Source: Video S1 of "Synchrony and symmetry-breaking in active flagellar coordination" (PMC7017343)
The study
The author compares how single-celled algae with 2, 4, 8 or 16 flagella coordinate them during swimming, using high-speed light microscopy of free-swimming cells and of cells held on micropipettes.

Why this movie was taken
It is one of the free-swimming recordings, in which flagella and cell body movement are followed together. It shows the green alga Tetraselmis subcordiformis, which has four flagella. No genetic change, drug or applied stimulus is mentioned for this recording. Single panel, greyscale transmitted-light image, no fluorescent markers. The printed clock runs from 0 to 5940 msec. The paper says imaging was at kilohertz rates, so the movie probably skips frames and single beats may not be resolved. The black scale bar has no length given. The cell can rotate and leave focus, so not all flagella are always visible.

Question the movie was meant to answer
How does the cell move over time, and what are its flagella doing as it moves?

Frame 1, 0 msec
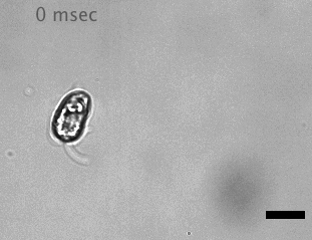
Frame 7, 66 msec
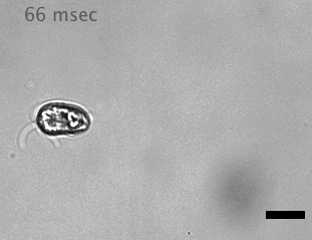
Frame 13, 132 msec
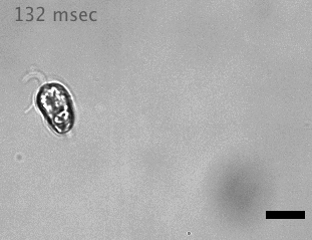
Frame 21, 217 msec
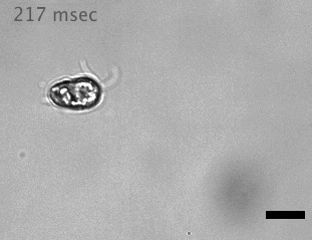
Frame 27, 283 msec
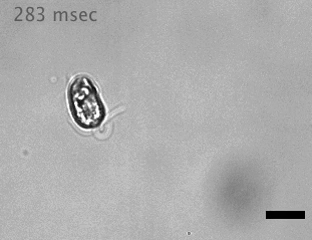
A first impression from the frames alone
Selective rest: some flagella apparently folded back and still while others on the same cell beat. Seen: a faint line arches from the pit over the inner shoulder and barely moves for about 5 s, while outer flagella repeatedly hook and project. Early on, a blurred strand briefly lifts on the inner side, so activity there may not be strictly zero. Inference: a subset of the four flagella, probably a pair, is held inactive while its neighbours row, which would explain the one-sided torque. Such independent gating in one cell bears directly on how multiflagellates control their appendages. The number of flagella in the line is unknown.

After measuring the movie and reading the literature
Two flagella rest while two keep beating
In this one recorded cell, an alga with four flagella spins for about five seconds while only the flagella on one side beat, which the paper already reports as two of four active; the resting side lifts briefly twice before all four start.

This is one cell of a four-flagella green alga that spins in loops for about five seconds, then swims away. The first reader proposed that some flagella lie folded and still on the inner side while others beat.

I turned each frame into the cell's own coordinates (about 18 turns). The loop centre stays on one side of the body. In 8 of 8 time windows the moving fan covers only the tip and outer shoulder. Large projections number 217 on the outer side and 11 on the inner side in frames 61-468, most of the latter beads or rim detail. That detector misses part of each real event, so I also checked every frame by eye.

Two results go against the observation as written. First, rest is interrupted: an inner flagellum lifts in frames 10, 11, 15 and 18, as the reader suspected, and again in 389, 390, 394 and 395, for about 80-90 ms each time. Second, the faint line is not a clean marker. Its dark edge remains in all 17 frames of these two episodes, and similar edges occur elsewhere on the rim. Either a second flagellum stayed folded, or part of the line is halo. In favour of a flagellum, the edge is most constant on the inner shoulder (97% of frames) and is absent in 8 of 8 frames after release, when flagella project to both sides; focus begins to change then too.

The resting flagella do not depend on the line: they are present, since they appear in both episodes and after release. That two rest is the author's count. That the imbalance causes the spin, and what switches them, is untested here.

Among four other movies, SV7 shows the same by measurement: one side of a held T. suecica is quiet, then active, and Figure 4b draws that pair folded beside the body. SV2 agrees by eye; SV5 is compatible but unassigned; SV3 is too defocused.

The source paper reports the finding itself. Figure 2b labels this recording 2/4 in the loops and 4/4 after, and the text names partial activation, ties it to turning, and says quiescent flagella can restart and stop. A later paper on an eight-flagella relative describes subsets switching off.

The interpretation is right, but it is the paper's own. What remains is two brief lifts in one cell, too coarsely sampled to show full beats, with no demonstrated effect on the spin, and of a kind the paper already describes (Figure S1b). Low interest.

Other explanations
1. The line is only body halo or theca edge. For: dip persists through both lifts, similar dips elsewhere on the rim. Against: strongest and most constant on the inner shoulder, joins the pit, absent in 8 of 8 frames after release. About 25% for the line; it would not remove the resting flagella, which the fan and the release show separately.
2. Inner flagella beat unseen, out of plane or through 11 ms sampling. For: single beats are not resolved here. Against: outer flagella, sampled alike, show many phases, while clear inner flagella appear in 8 frames of two episodes in an every-frame check by eye; the author's kilohertz data give 2/4. About 4%. A full-rate test cannot be run on this file.
3. Inner flagella missing or shed. Against: seen in both lifts and after release. Below 1%.
4. Registration artefact. Against: lift 2 and release are visible in raw frames. Below 1%.

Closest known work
PMC7017343 (source, opened): same cell, same finding, same count, same consequence for the path. Left over: two brief lifts during the 2/4 phase, whose kind (a quiescent flagellum restarting and stopping) the paper states in general and Figure S1b shows in another species. PMC7616082 (opened, passages only): P. octopus stops by sequentially deactivating subsets of flagella, raising track curvature; same principle, other species. PMC7935092 (opened at search words): nothing more specific in the returned passages. PMC3973360, PMC11098555 (abstract openings only): Chlamydomonas flagellar asymmetry, not a resting pair.

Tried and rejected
Simplex registration gave no output; replaced by angle search with correlation. A bright-pixel detector flagged beads, halo and passing active flagella as inner events; a stricter one misses part of each lift, so every frame was checked by eye. Using the line's dip as a marker of a folded flagellum failed as a specific test: it persists during both lifts. Spin slowing in lifts rejected as non-specific. Beat frequency not estimated, because of sampling. Searches gave no closer case.

